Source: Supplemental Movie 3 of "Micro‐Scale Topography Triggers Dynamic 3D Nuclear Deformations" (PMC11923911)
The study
The authors culture adherent cells, including human umbilical vein endothelial cells (HUVECs), on fibronectin-coated PDMS microgrooves that imitate the anisotropic topography of the basement membrane, and study how the substrate affects the shape and position of the nucleus.

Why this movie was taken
It is part of the live-imaging description of how the nucleus behaves relative to the whole cell. Untreated HUVECs lie on grooves 5 µm wide, 5 µm apart and 5 µm deep, running vertically in the image; the grooves themselves are not stained. Red is CellMask (cell membrane), blue is Hoechst (nucleus). Single panel, widefield, 20X objective, one frame every 5 min, printed clock from 00:00 to 02:35 h:min. Scale bar 20 µm.

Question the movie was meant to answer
How do the shape and position of the nucleus relate over time to the shape and movement of the cell on the grooves?

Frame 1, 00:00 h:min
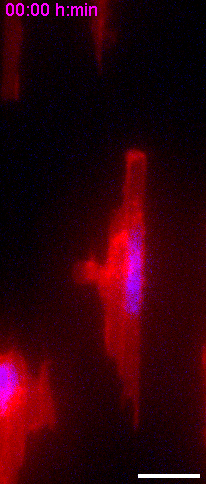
Endothelial cells line vessels and read the texture of the basement membrane beneath them. HUVECs on grooves of these dimensions elongate along them and place long focal adhesions on the ridges [PMC9120158], so traction probably runs along that axis. The nucleus, coupled to the cytoskeleton through LINC complexes and stiffened by lamins and chromatin, is squeezed and positioned by those forces, and in grooves this deep it can also sink between the walls. The experiment asks whether nuclear shape and position follow the cell's shape and movement, or whether the groove imposes its own constraint.

The central HUVEC is already strongly aligned, about 90 µm long and little more than 10 µm wide through most of its body. It extends a blunt, bright-tipped arm at one end and tapers to a thin tail at the other, suggesting front and rear, though only movement can confirm that. Its Hoechst-stained nucleus is a rod of roughly 28 by 6 µm, pressed against one flank. That width is close to one groove, so it probably lies within one. Faint lines about 10 µm apart in the background give the groove period, but they do not show which half is groove and which is ridge. CellMask is brightest beside the nucleus, probably thicker cytoplasm and internalised membrane. From there a short, rounded lobe reaches sideways across the groove axis, so contact guidance is not absolute. A neighbour's partly visible nucleus looks less slender.

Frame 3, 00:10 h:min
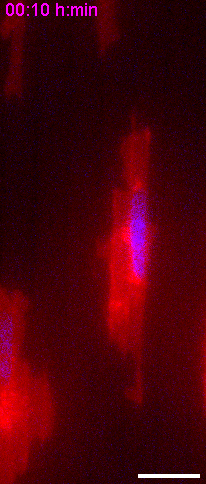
The central cell is migrating along the groove axis and carrying its nucleus with it, which confirms the blunt arm as the front. In ten minutes the front gains about 7 µm, the tail shortens by about 9 µm and the nucleus travels about 12 µm, roughly 7 µm and then 5 µm. Its rod shape barely changes, so the nucleus slides as an already confined body and does not need to deform with each step. It also moves slightly closer to the front, probably through actomyosin pulling via LINC complexes, pushing from the contracting rear, or both.

The front widens into a sheet and sends out a thin spike, which then partly withdraws. The sideways lobe shrinks to a remnant, as expected if protrusions across the grooves gain little stable adhesion.

The neighbour surges the same way: after little movement, the visible part of its nucleus advances over 10 µm in five minutes and looks longer and dimmer. It may be squeezing into a groove, but the nucleus is cropped.

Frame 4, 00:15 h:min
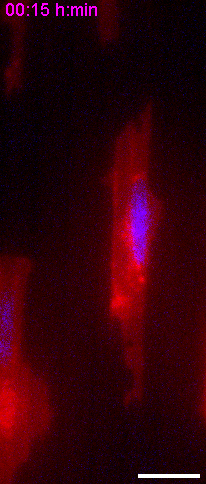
The central cell is still migrating along the groove axis, and its flank now catches up with its leading arm. The side strip that ended near the front of the nucleus now runs almost to the leading edge, either by advancing over 15 µm along its own ridge or by sideways spreading of the front sheet. The tip itself gains only a few micrometres.

The rear releases unevenly: its broad shoulder retracts about 10 µm while the tail tip hardly moves. Adhesions probably still hold the tip while actomyosin contraction pulls in the body.

The nucleus advances about 4 µm, slower than the 5 to 7 µm of each earlier interval. It slows with the tip and the tail, so withdrawal of the rear shoulder alone does not keep it at full speed. It remains a rod, slightly shorter and fuller in the middle, but that change is near the limit of resolution. A low membrane lobe beside it now crosses the groove axis on the opposite flank, so sideways probing continues.

The neighbour's front advances about 10 µm and its cropped nucleus somewhat less, so this cell's protrusion probably outpaces its nucleus.

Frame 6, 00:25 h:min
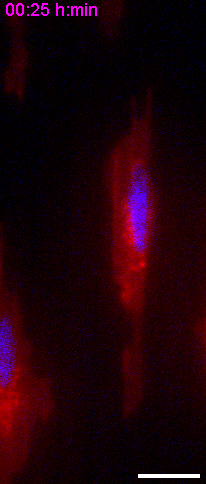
The central cell pauses, then lengthens at both ends, so its movement along the grooves is intermittent. In the first five minutes its leading edge withdraws about 4 µm and the nucleus nearly stops. The front then shoots out roughly 8 µm as two thin parallel spikes, and the nucleus advances 3 to 4 µm. Nuclear advance therefore resumes with protrusion, which fits forward pulling but doesn't prove it.

Meanwhile the tail reaches about 4 µm backward and broadens into a paddle beyond a thin neck. It isn't merely an anchored remnant, as I suggested earlier; it can probably protrude again. The cell gains at least 7 µm in length while its nucleus stays a rod of about 26 µm, so whole-cell stretch is not passed on to it. A bright membrane body behind the nucleus travels with it, suggesting that nucleus and nearby organelles move as a unit.

The neighbour reverses, its broad front and nucleus both retreating. Its nucleus also brightens, possibly through a change in focus, leaving earlier squeezing uncertain.

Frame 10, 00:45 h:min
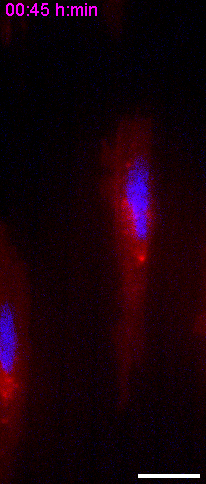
The central cell contracts at its rear, then turns that rear protrusive again, so its polarity along the grooves has weakened. By 00:35 the tail has pulled in about 14 µm and its paddle has merged with the body, while the front holds. The front spikes then collapse by about 8 µm, and the rear grows back roughly 10 µm as a thin taper, supporting the earlier idea that this tail can protrude.

The nucleus still advances about 3 µm, part of it while the leading edge withdraws, then stops as the rear re-extends. That weakens the case for pulling by protrusion alone; pushing by rear contraction fits better, though the two aren't separated here. As the cell shortens, the nucleus becomes a wedge, broader in front and slightly shorter, so some cell relaxation may reach it; blur limits certainty.

The neighbour retracts its sideways lobe, then extends forward again along the grooves, its nucleus advancing about 5 µm.

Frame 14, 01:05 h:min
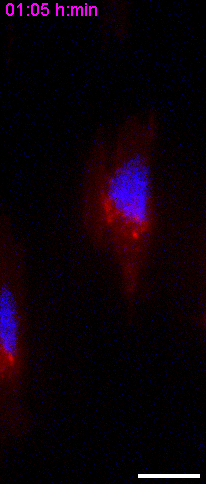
The central cell gives up its elongated shape, and this time its nucleus changes with it. The rear retracts about 27 µm over the interval while the front holds, so tail adhesions are probably releasing under actomyosin contraction. The cell shortens from roughly 95 to 70 µm without moving forward.

At the same time, a lobe spreads across the groove axis and persists as a strip along the flank, so sideways protrusions can be stabilised here, contrary to my earlier view. The nucleus bulges toward that lobe, first at its middle and front while its rear stays a narrow stem, then shortens to about 21 µm and widens from about 7 to 12 µm. It is now wider than one groove, so at least part probably rises over a ridge; its straight opposite edge may still follow a wall. Lost axial tension and sideways pulling could both contribute. Bright perinuclear membrane shifts to the bulging side.

The neighbour's nucleus stays slender and advances about 5 µm, so this rounding is specific to the reshaping cell.

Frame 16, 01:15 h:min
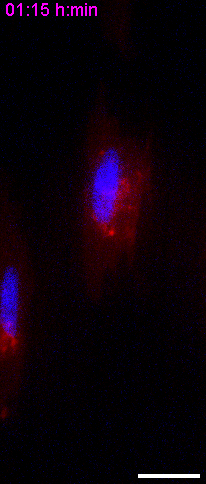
The central cell has switched tracks, moving its nucleus sideways by about one groove period. By 01:10 the nucleus is a rounded wedge about 17 by 15 µm, wide enough to span two grooves and the ridge between them. In the next five minutes its new edge holds while the old one withdraws about 7 µm, leaving a slightly tilted rod of roughly 24 by 9 µm, some 10 µm from the former line. It now lies in the next interval between the faint substrate lines, close to the same position relative to a line as before. It has therefore probably crossed a ridge into the next groove, although which half is groove is not marked. The rounding I linked partly to lost axial tension now looks mainly like a transit shape.

The cell led this shift: the side strip grew at both ends into a new front and tail, while the old ones retracted. Anchored protrusions probably pulled the nucleus across, with renewed axial tension or groove walls slimming it. Bright perinuclear membrane now flanks its trailing side.

The neighbour's slender nucleus advances 6 to 7 µm along its groove axis.

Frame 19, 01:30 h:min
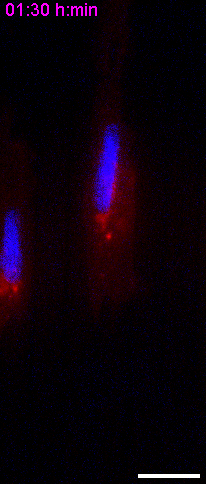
The central cell rebuilds its long axis on the new track, and its nucleus slims with it. The cell lengthens from about 70 to 79 and then nearly 90 µm, first by a thin backward tail, then by a front surge of about 12 µm. Over the same ten minutes the nucleus goes from 24 to 29 µm long and thins to about 6 µm, close to its starting shape. It first stretches at both ends, then advances, then nearly stops. Restored axial tension and confinement by the new groove could both contribute; a slight tilt suggests it may not be fully seated.

The old front flank stays withdrawn, and bright perinuclear membrane gathers behind the nucleus, so front-rear polarity is probably re-established. By 01:30 the front meets or overlaps a faint process from a cell ahead, hiding its tip, while the tail partly retracts.

The neighbour accelerates: its nucleus travels about 18 µm, half of it in the last five minutes, as its rear retracts. Its shape barely changes, so fast travel along a groove needs little nuclear deformation.

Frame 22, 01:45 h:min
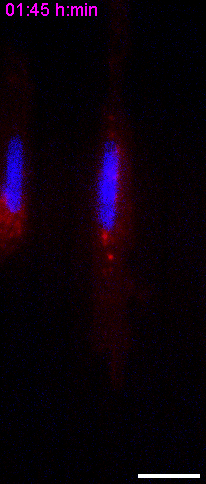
The central cell reverses polarity: what was its tail becomes the leading end. That end extends about 22 µm along the groove axis, first as two prongs and then as a single narrow tip, while the old front arm thins. The nucleus follows, but only by about 6 µm in small, steady steps, so protrusion leads and nuclear transport lags. The nucleus remains a rod of roughly 28 by 6 µm and loses its slight tilt, probably as it seats in the new groove or as tension evens out along the axis.

Contact with the cell ahead may have triggered this, as in contact inhibition of locomotion elsewhere, but the faint overlap can't show it. My earlier reading of restored forward polarity was premature: the bright membrane body keeps its place beside the nucleus and now precedes it. In the neighbour, similar membrane trails the nucleus, so its position doesn't predict direction.

The neighbour keeps running the opposite way, nucleus and rear both advancing about 24 µm with little nuclear deformation.

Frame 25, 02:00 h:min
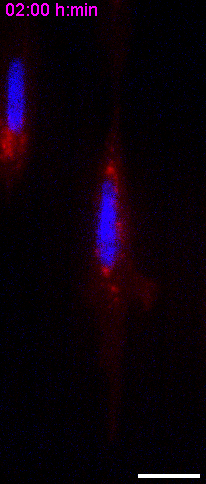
The central cell commits to its reversed polarity, and its nucleus now picks up speed. The nucleus travels about 12 µm toward the new front, first at 3 to 4 µm per five minutes, then nearly 6. The front gains about 17 µm overall: it forks, briefly withdraws and re-extends as a single narrow tip. The nucleus keeps moving through that withdrawal. Meanwhile the trailing cytoplasm narrows into a taper, so rear contraction probably contributes, although forward pulling could still act. The old arm may remain attached, but its faint overlap with the cell ahead hides the connection.

The nucleus stays a rod of about 28 by 6 µm, again moving without marked reshaping. A lobe grows across the groove axis just ahead of it, roughly one groove period away, yet the nucleus does not bulge toward it; sideways protrusion alone is therefore insufficient, so far, for track switching.

Bright membrane now also follows the nucleus, so my earlier description of it simply preceding the nucleus was incomplete.

The neighbour's nucleus runs about 25 µm the opposite way, slowing slightly, with its rear close behind.

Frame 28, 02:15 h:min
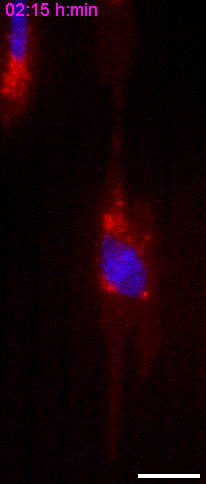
The central cell begins what looks like a second track switch, and its nucleus deforms toward the new side strip while still advancing. The lobe noted earlier grows along the groove axis in both directions, reaching back past the nucleus and over 15 µm further forward. The nucleus widens on that flank from about 6 to 15 µm and shortens from 28 to 20 µm, first broadening at its leading half while its rear stays narrow. Its opposite edge barely moves, so it probably now spans a ridge.

Its rear advances about 17 µm but its front only 10, so axial compression or rear pushing could add to sideways pulling. A bright membrane spot moves sideways with the bulging corner. The main front still extends about 5 µm and the thin old arm persists, so whole-cell shortening isn't required. The earlier lack of a bulge was a delay: the lobe probably had to become an anchored strip first.

The neighbour's nucleus, still slender, runs about 23 µm the opposite way and is leaving the view.

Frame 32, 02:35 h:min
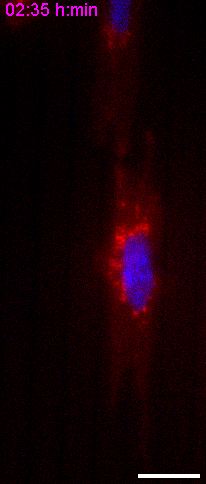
The central cell completes most of a second track switch, again placing new ends before its nucleus settles. The side strip lengthens backward by about 16 µm in the first five minutes, then forward by roughly 25 µm, while the old front retracts by nearly 20 µm. Anchorage and traction have probably moved to the new strip.

The nucleus follows leading tip first: its front tapers into the new line by 02:25, and its broad rear withdraws from the old one mainly in the last ten minutes. It goes from about 20 by 15 to 24 by 10 µm, now some 9 µm, or nearly one groove period, from its earlier track. It lies between the same faint substrate lines as at the start, so it has probably returned to its original groove. Its centre gains only about 1 µm along the axis over these twenty minutes, so the crossing almost halts its forward run. Still wider than a groove, it is probably not fully seated. Bright perinuclear membrane flanks its trailing side, as in the first switch.

The cell behind now brings part of a narrow nucleus into view, advancing toward the central cell's rear. That keeps contact-driven reversal plausible, but unproven. The original neighbour leaves.

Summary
HUVECs on these grooves probably move by anchoring protrusions along ridges, where their focal adhesions lie on grooves of this size [PMC9120158], and pulling on them with actomyosin, with the nucleus following through its cytoskeletal links. At 00:00 the central cell is elongated along the grooves, its nucleus a rod about 28 by 6 µm. It carries that rod forward until 00:15, then pauses, lengthens at both ends (00:25) and, after a rear contraction, re-extends its rear (00:45).

By 01:05 the cell shortens and spreads a strip sideways. Its nucleus rounds up and moves about 10 µm across, one groove period (01:15), then slims again as the cell lengthens (01:30). After 01:30 the cell reverses, and its nucleus runs back along the new track until 02:00. A second side strip then draws the nucleus across in the opposite direction, so by 02:35 it lies between the same faint substrate lines as at the start, probably in its original groove, about 24 by 10 µm and still wider than a groove.

The neighbour's slender nucleus travels along the groove axis with little reshaping.

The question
The movie answers partly. Nuclear position follows the cell, with a lag: membrane ends move first, and the nucleus follows them along the grooves (01:30–02:00) or across to a new strip (00:45–01:15, 02:00–02:35). During each crossing its run along the axis almost stops (00:55–01:15, 02:15–02:35). Nuclear shape follows how far the cell spreads across the grooves. The nucleus stays a rod during axial travel (00:00–00:25, 01:30–02:00), widens together with the cell body during crossings and narrows afterwards, although a wide nucleus itself adds to that body width.

Cell length is a less general guide. Up to 01:25 the nucleus becomes less elongated as the cell shortens and recovers with it (rank correlation about 0.8). In the second crossing it widens while the cell stays around 100 µm long, so lost axial tension is not required. Settled nuclei, the neighbour's included, sit about 2 to 3 µm from a faint substrate line, which suggests they share one kind of track. Force and groove confinement still cannot be separated, because groove and ridge are not labelled and depth is unresolved. The detailed evidence comes from one cell, though the companion movie shows another nucleus widening and shifting about 10 µm sideways. A file mix-up is unlikely, since nuclear and cell behaviour here agree with this movie's description, but it is not excluded.

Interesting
The nucleus's projected area rises about 1.4-fold from the early rod to the first crossing shape (01:10), and about 1.3-fold relative to the later rod. If volume is constant, the nucleus probably stands tall in a groove and flattens over the ridge. I am confident of the widening, less of the height change. Confocal stacks with labelled grooves would test it. Lamin A/C limits nuclear passage through narrow constrictions in many cells [PMC12867410], so depleting it could show whether stiffness limits crossing here.

Bright perinuclear membrane flanks the trailing side of the nucleus after both crossings (01:15, 02:35). It may be internalised CellMask in endosomes or Golgi, dragged behind or helping to push. The position is fairly clear, its role a guess. Organelle and centrosome markers, with microtubule or dynein inhibition, would test this.

The central cell reverses soon after apparent contact with a cell ahead, whose nucleus later follows it (02:35). This could be contact inhibition followed by pursuit; confidence is low from one event. Comparing isolated and colliding cells, with VE-cadherin blocked, would test it.

